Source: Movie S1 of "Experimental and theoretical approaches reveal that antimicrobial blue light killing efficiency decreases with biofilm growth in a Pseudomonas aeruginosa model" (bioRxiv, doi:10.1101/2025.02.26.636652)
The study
The authors grow biofilms of the bacterium Pseudomonas aeruginosa (strain PAO1) in small flow channels on a microscope stage, irradiate chosen positions with 405 nm blue light at different ages, and test how well the light kills the cells. They compare the data with a physical model of light in a biofilm.

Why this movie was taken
It is a typical control, a PAO1 biofilm that receives no blue light irradiation. Exponentially growing cells were injected into a PDMS-glass channel (1 mm x 0.25 mm x 30 mm) and left for 30 min at 37°C; M9CA medium was then pushed through (0.5 mL/h in the methods). The start of flow is time zero in the study. Single panel, transmitted light (brightfield, no phase contrast), grey scale, no fluorescent marker; focus is on the inner top surface of the channel, 40x objective. The authors use the drop in transmitted light as a measure of biomass. 6 images per hour (10 min apart), 138 frames; no clock or scale bar is visible in the frames supplied. The full camera field is given as 215 x 165 µm, probably the field shown.

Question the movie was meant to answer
How does an unirradiated biofilm develop on the channel surface over time?

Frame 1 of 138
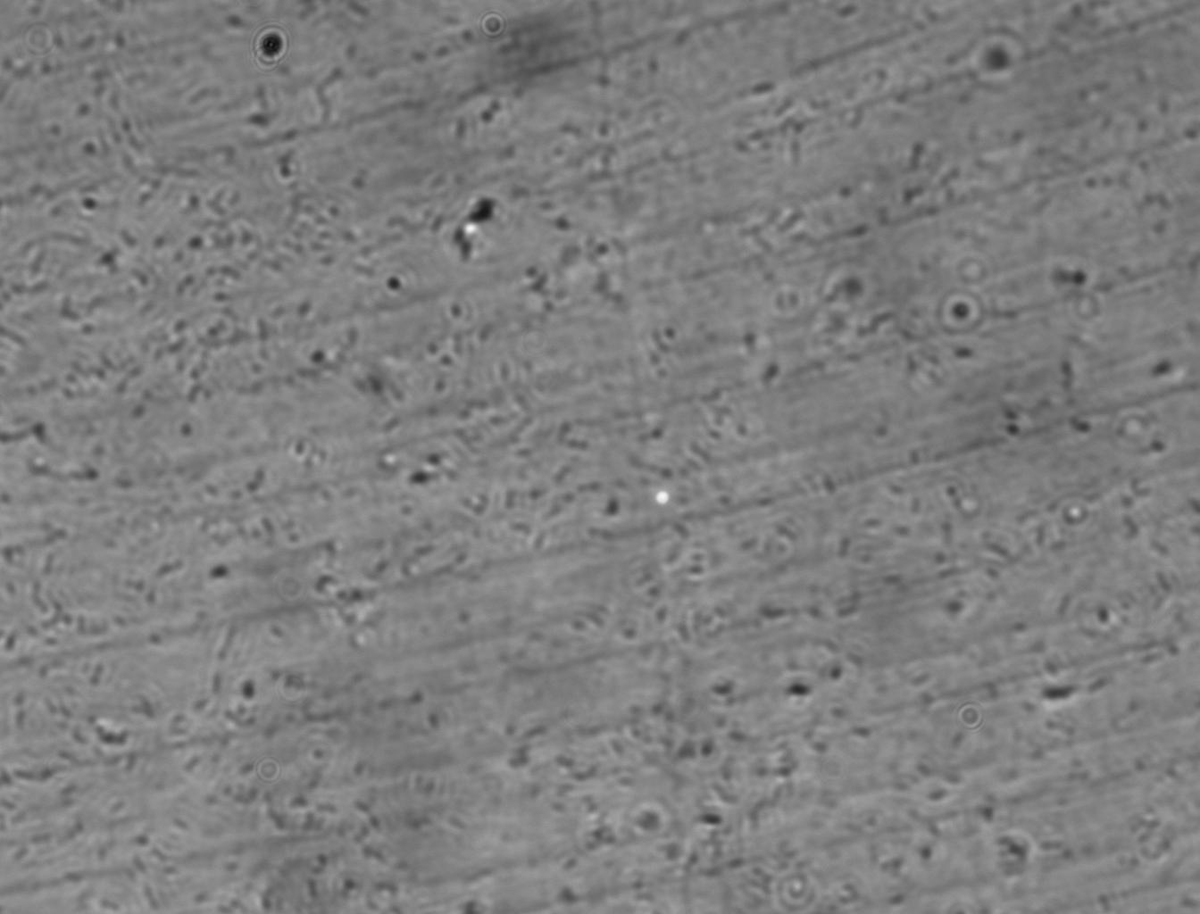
*Pseudomonas aeruginosa* PAO1 is starting to colonise the wall of a flow channel. Each cell is a rod, here mostly 2-3 µm long. From other work, a polar flagellum brings the cell to a surface, and type IV pili help it hold on and twitch across. Surface contact raises the second messenger cyclic di-GMP, which favours secretion of matrix, in PAO1 mainly the polysaccharides Psl and Pel with extracellular DNA (PMC5767216). Daughter cells held by this matrix can build a biofilm, while flowing M9CA medium feeds them, brings oxygen and washes away loosely held cells. This control receives no blue light, so it shows the growth against which killing by light must be judged; biomass will register as a loss of transmitted light.

At present the population is at the attachment stage. Short rods lie singly or in small loose groups, unevenly spread with much bare wall between them, and the field stays almost as bright over cells as beside them, as expected for less than one cell layer. The long parallel streaks are probably texture of the channel wall rather than cell chains. The sharpest dark speck, the central bright point and the broad dark smudges sit at the same places in the authors' companion field, so they belong to the optics, not to the bacteria. A still frame cannot show which rods are firmly attached, moving or dividing, and no matrix can be seen without a stain.

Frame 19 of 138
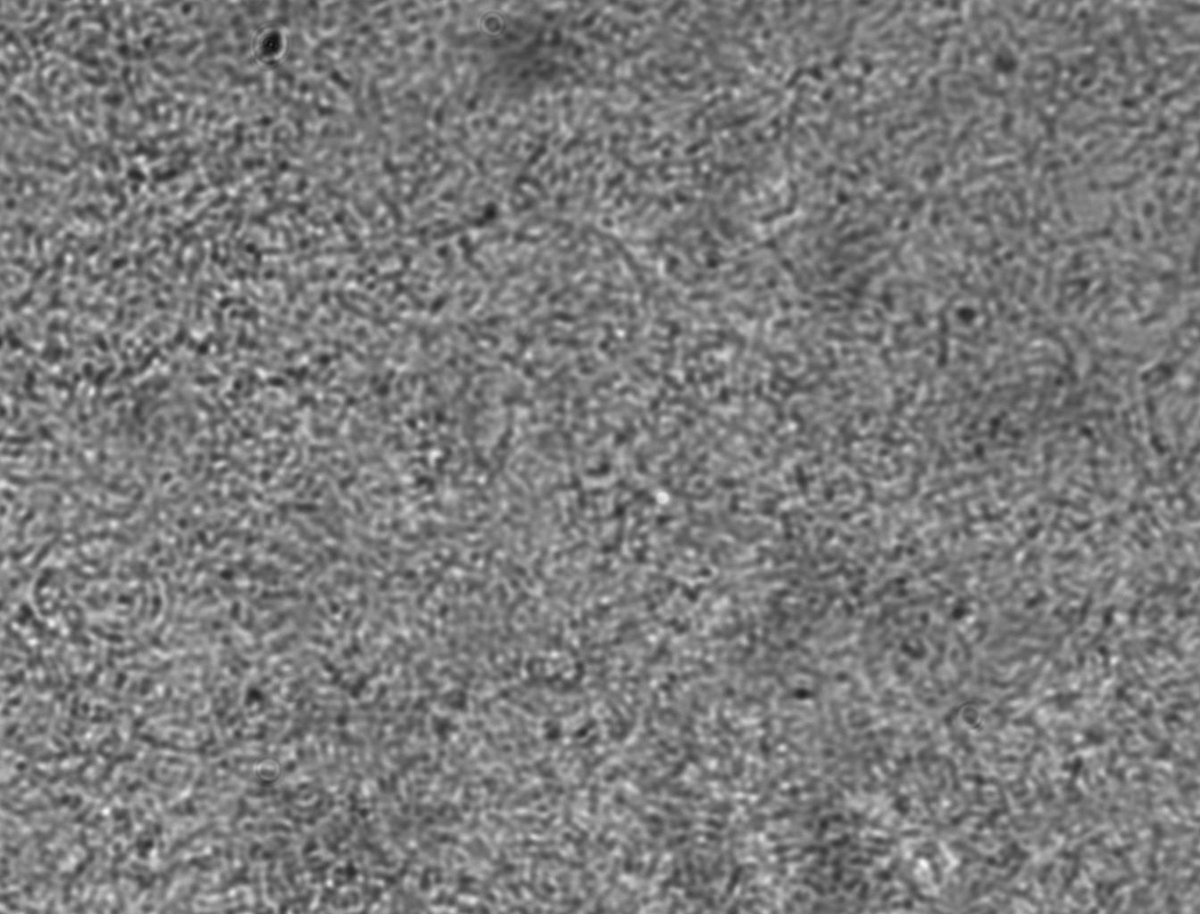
The attached population has gone from scattered founders to a nearly continuous mat in about 3 h, and its cells do not stay where they land. Cells and their groups occupy roughly a fifth of the wall at first, about half by 1.3 h and nearly all by 3 h, probably because they divide. Yet between images 10 min apart only about a quarter of the early rods, and later fewer, keep the same place and orientation, so strict growth in place cannot explain the mat. Twitching would be fast enough: *P. aeruginosa* has been tracked on polymer surfaces at 3-21 nm/s, or 2-13 µm in 10 min (PMC8291582). Landing and leaving in the flow could also exchange cells, and images this far apart cannot separate these.

The loose, branching groups merge sooner where founders were denser; the sparser side lags and still keeps some smoother, thinly covered patches. In the last half hour, separate rods give way to a coarse speckle, probably because cells now overlap or stand up from the wall and scatter light at several depths. Average transmission has fallen only about 2%, so the biofilm is probably only a few cells thick. The wall streaks stayed fixed until cells hid them, supporting their reading as wall texture.

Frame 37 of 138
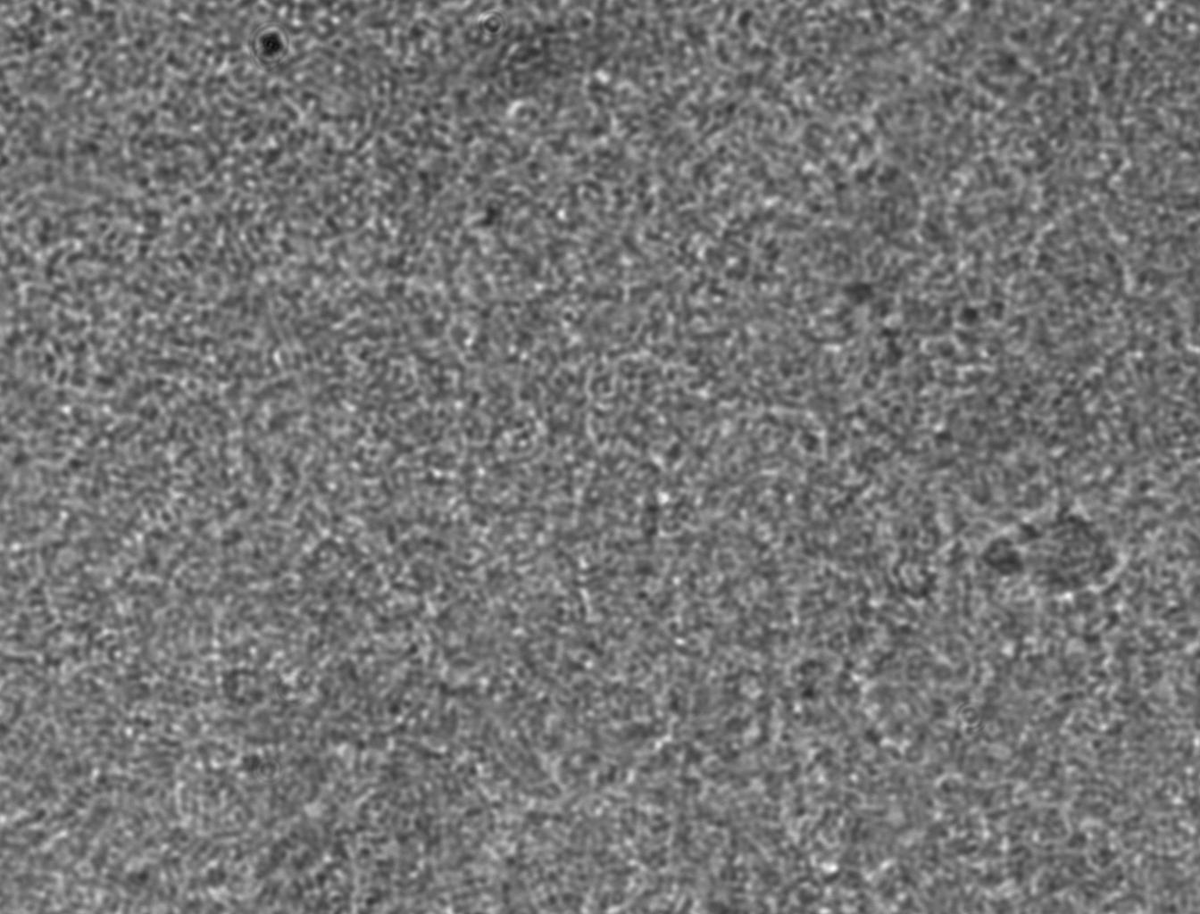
The population closes its last thin patches and then thickens as a continuous biofilm, in a burst followed by a slower phase. In the first hour, cells fill the sparser side until it matches the rest, speckle contrast climbs to its peak, and transmitted light falls at its fastest so far, about 4% in 1 h. This is probably the change from one crowded layer to overlapping layers, when each added cell still scatters strongly. Over the next 2 h, light falls only about 1% per hour and the speckle gives way to a finer, more even grain in which single rods are no longer traceable, as expected when light crosses several disordered cell layers. Growth may be slower now, more daughters may leave in the flow, or added layers may simply register less strongly. Much of the grain differs after 10 min, so cells are probably still moving or being exchanged.

In the last hour, a distinct dark oval about 23 by 13 µm emerges on the formerly sparse side, from smaller rounded patches. It could be a compact microcolony, a captured aggregate or a local loosening of the mat; brightfield cannot separate these, nor show whether matrix holds it.

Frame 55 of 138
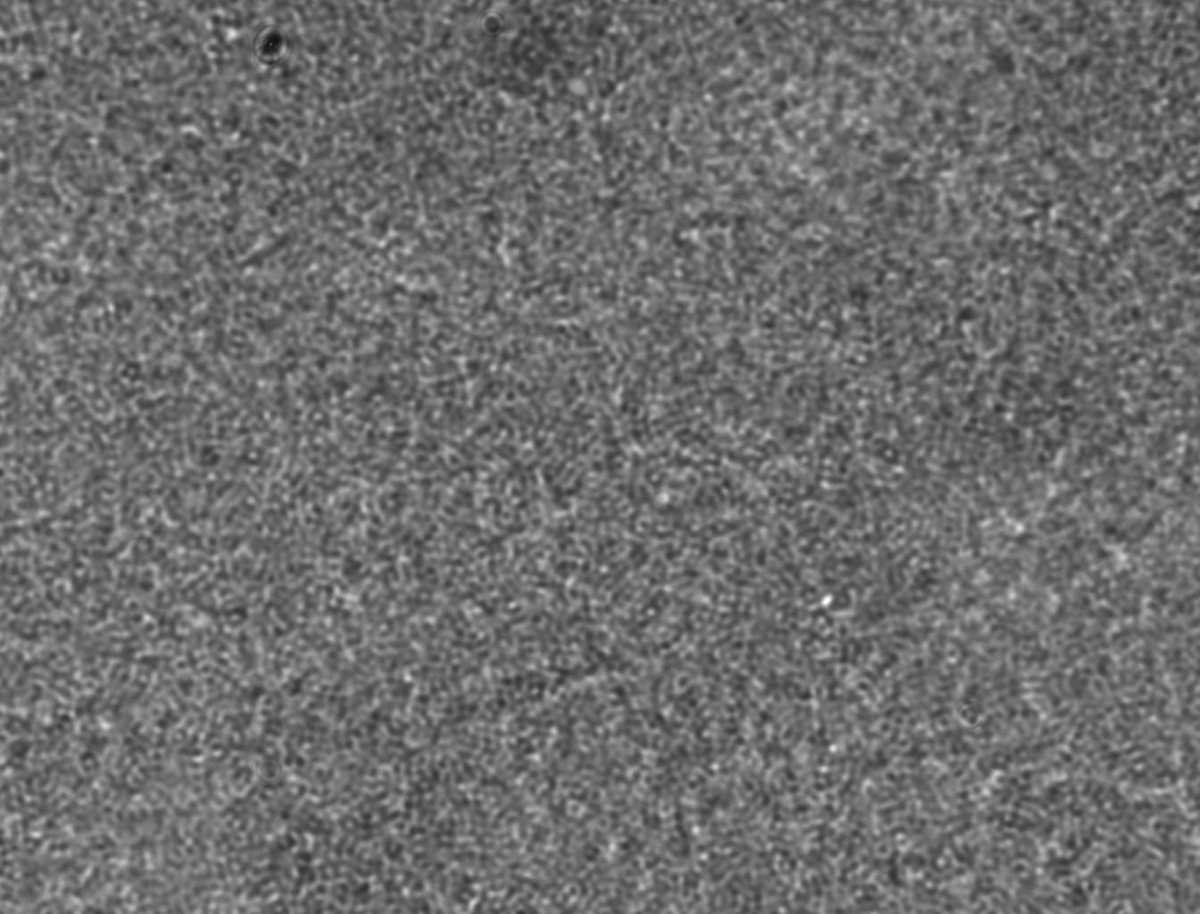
The biofilm keeps adding biomass at a steady pace and begins to thicken unevenly. Transmitted light falls about 6% in these 3 h, slightly more than in the previous 3 h and about twice as fast as in the 2 h before this interval, so cells probably continue to divide and accumulate in more layers despite any loss to the flow. The fine grain is almost wholly replaced within half an hour, as expected if cells grow, push neighbours or move, though a small change at any depth also alters it.

The distinct dark oval does not grow into a lasting microcolony: it shrinks and fades over about 1.5 h. By the end its site lies inside a zone that passes more light than the surrounding film, one of three such zones about 20-30 µm across that have appeared as the film darkens. These zones were not bright before the film formed, so biomass is probably accumulating more slowly there. The oval may have been a loosely held aggregate that dispersed, leaving thinner film behind, but brightfield cannot tell this from local loosening. Transmitted light sums the whole channel depth, so growth on the opposite wall could also shape such soft-edged zones.

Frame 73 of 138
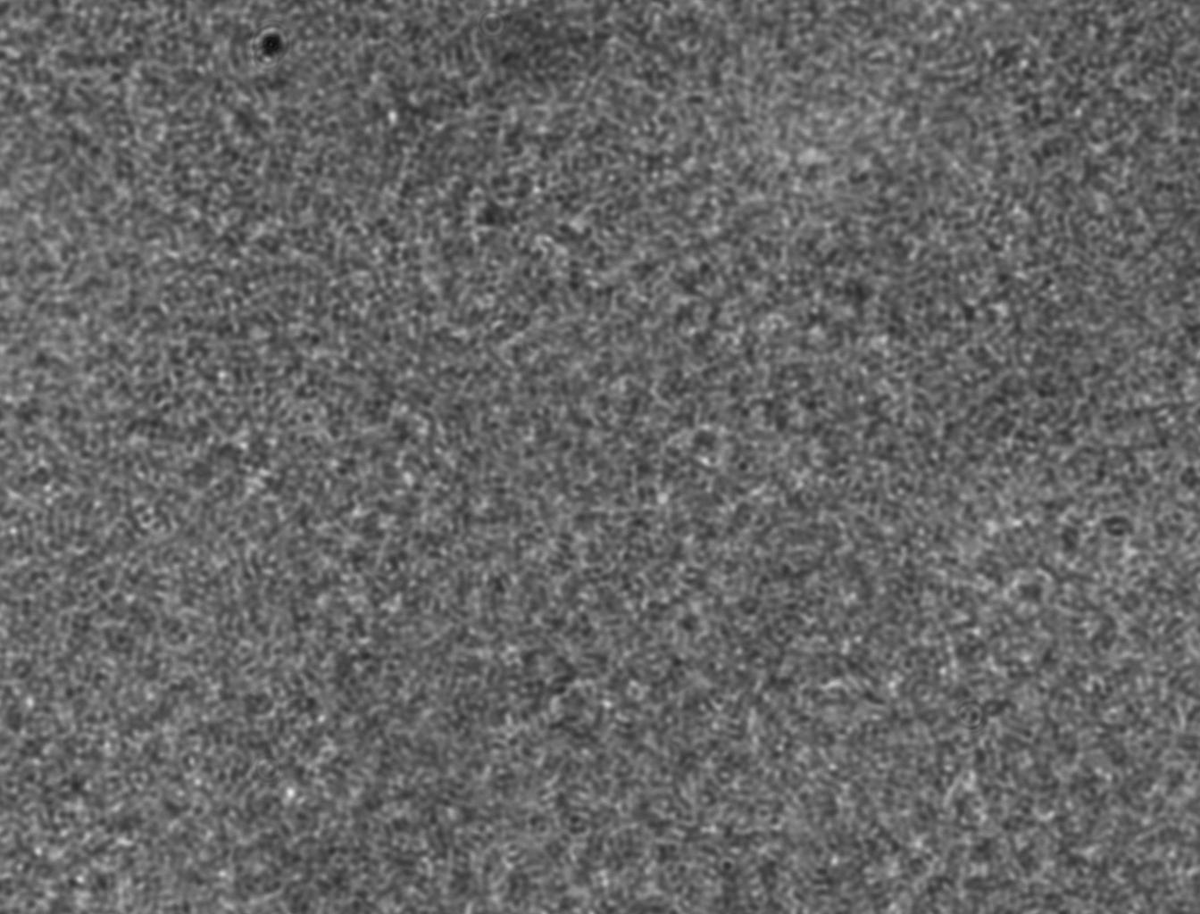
The biofilm is still thickening, as fast as in the previous 3 h: transmitted light falls another 6-7%, bringing the loss since the first image to about 19%. The decline is close to linear rather than exponential, so growth per cell is probably slowing or cells are leaving in the flow. Oxygen could be a limit: in another bacterial biofilm, grown 12 h in a channel of the same height, oxygen in the flow fell well below that in an empty channel (PMC5389662). Brightfield cannot separate slower division from loss.

Thickening is uneven. The three paler zones widen to roughly 30-45 µm and darken about a third more slowly than the rest, so the film is becoming a patchwork of denser and thinner or looser areas. Their outlines spread gradually and no bare wall opens, which argues against sudden sloughing. Lower growth, greater loss to the flow or uneven growth on the opposite wall could each explain them.

The fine grain is almost wholly replaced within half an hour while the film stays closed, which fits cells dividing, shifting and being exchanged. A few dark points a few µm wide that show through the film were already on or near the wall in the first image, so they are debris or early particles rather than new cell clusters. No new microcolony or large detachment is visible.

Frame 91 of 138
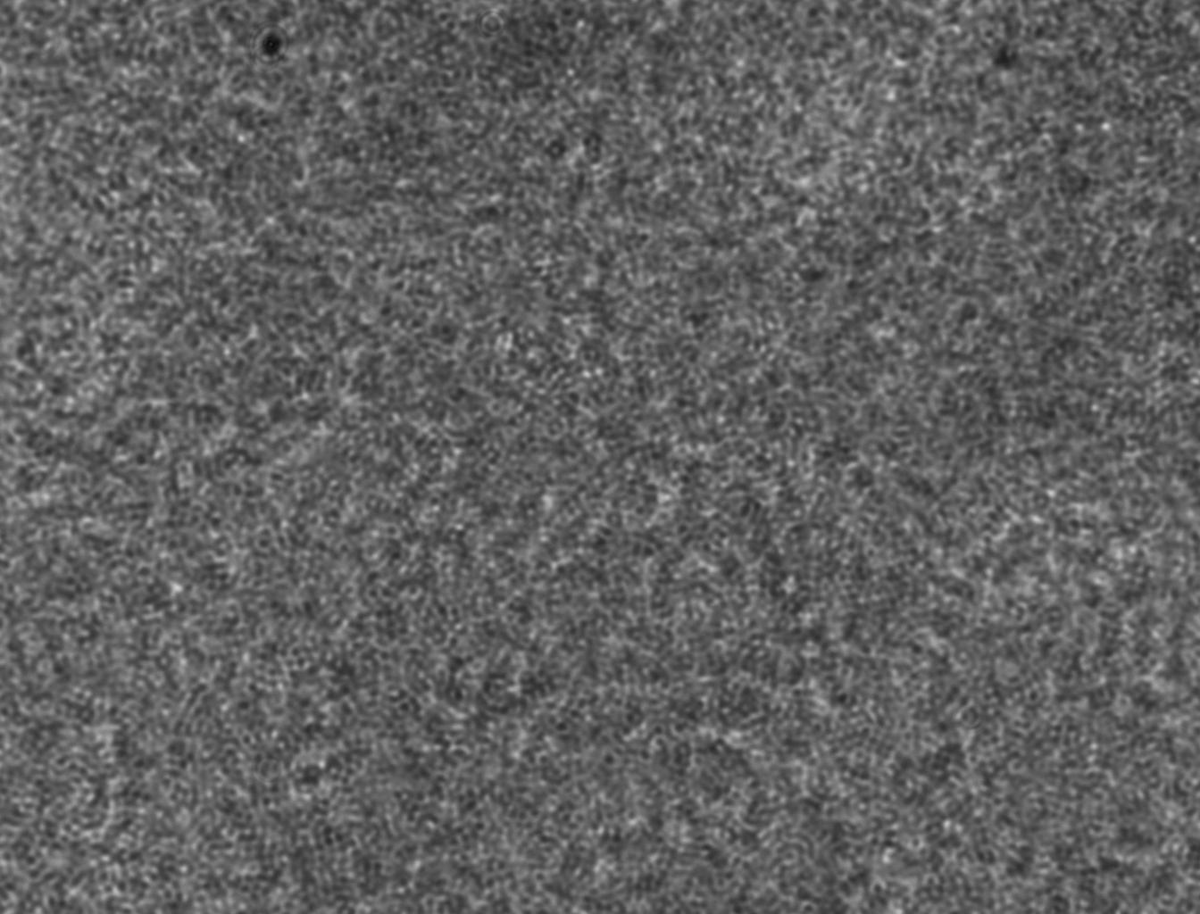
The biofilm thickens steadily for the first 2 h, then its net gain of biomass almost stops. Transmitted light keeps falling at about 2.5% per hour until about 14 h, then by only about 0.5% in the last hour, both in the denser film and in the paler zones. A field-wide pause in growth or a temporary rise in cell loss would explain this; a change in lamp or focus could mimic it, and fine contrast rises slightly over the same period. No gap opens, so large detachment is not shown. Bacteria also scatter light mostly forward, so some thickening could go unseen.

The film is also becoming less mobile. After allowing for small stage shifts, more of its fine grain is still recognisable after 10 min, and after half an hour, than at 6-12 h. Cells near the wall may be dividing more slowly, be packed more tightly or be held better by matrix, which is not visible here. The paler zones continue to widen, to roughly 40-55 µm. The small dark points that come and go in contrast were present before the film formed, so their fading or sharpening probably reports the overlying grain or focus rather than clusters forming and dispersing.

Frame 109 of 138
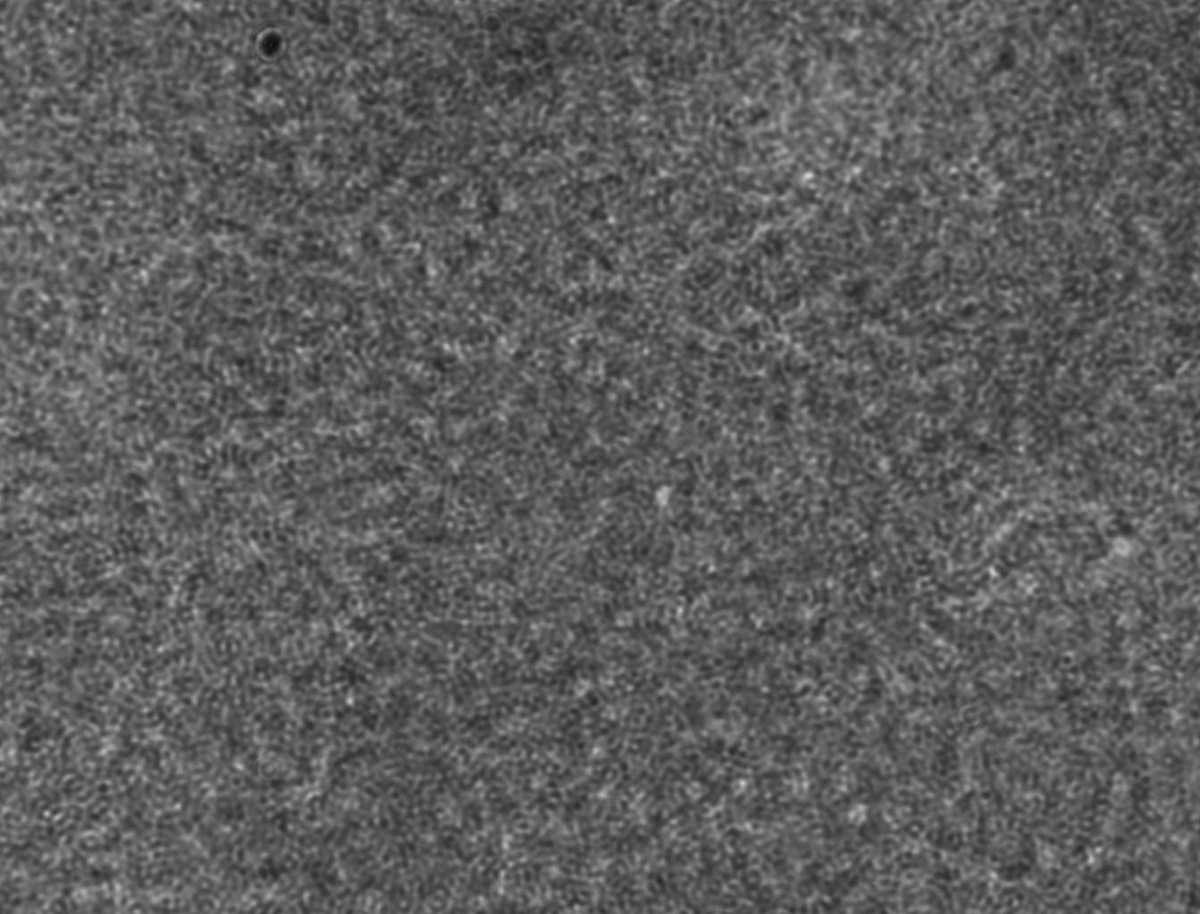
The biofilm pauses for about another hour and then resumes thickening, more slowly than before. Transmitted light is nearly flat until about 16 h, then falls about 1.5% per hour, roughly two thirds of the rate before the pause. This fits a film whose growth is increasingly limited by supply or offset by loss, though lamp drift cannot be excluded.

In the paler zone on the once sparse side, a partly bright-edged oval about 25 µm across becomes distinct about halfway through the interval and remains to its end. It lies at the site of the dark oval seen at 6 h and has a similar outline, so the same spot may hold an anchored cell group, a cavity or a flaw in the wall, now seen with its contrast reversed through a thicker film. Brightfield shows neither its height nor its matrix. It does not open into bare wall.

Such persistence is no longer peculiar to this spot. Coarser texture across the film now outlasts an hour, and more of the fine grain survives half an hour than at 15 h. Cells probably move or are exchanged less near the imaged wall, either because they are packed and matrix-bound or because they grow more slowly. The grain still changes, so the film is not frozen.

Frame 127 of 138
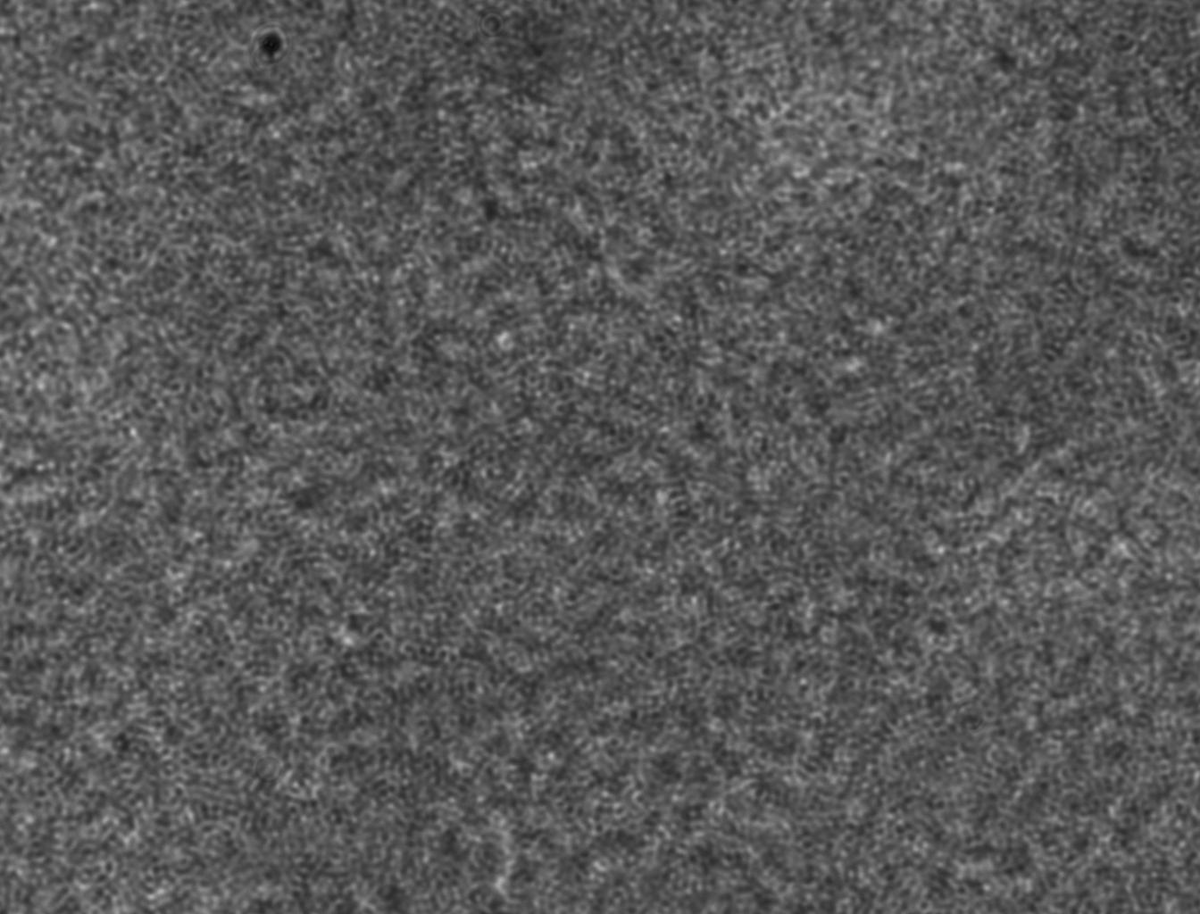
The biofilm remains a closed layer and keeps thickening slowly at about 21 h: transmitted light falls another 5% in these 3 h, to about 30% below the first image. The paler zones still pass more light, but they widen little now and darken almost as fast as the rest, so the patchwork set up earlier is largely kept while the whole film gains biomass.

The texture is now at its most stable since the film closed. Some of the fine grain is recognisable after an hour, and coarser structure lasts for several hours, so cells near the imaged wall are probably shifting and exchanging less, while much of the new biomass may be added elsewhere in depth. That last point is a guess, since brightfield does not resolve depth here.

The oval noted at 18 h loses its clean outline, although parts of its edge and a bright point at one end keep their places. A curved bright line about 14 µm long, already faintly present before this interval, also holds its position throughout and only varies in contrast. A filament, a fold or a seam between cell groups would fit, but so would ordinary long-lived texture of a packed film, which persists about as well elsewhere.

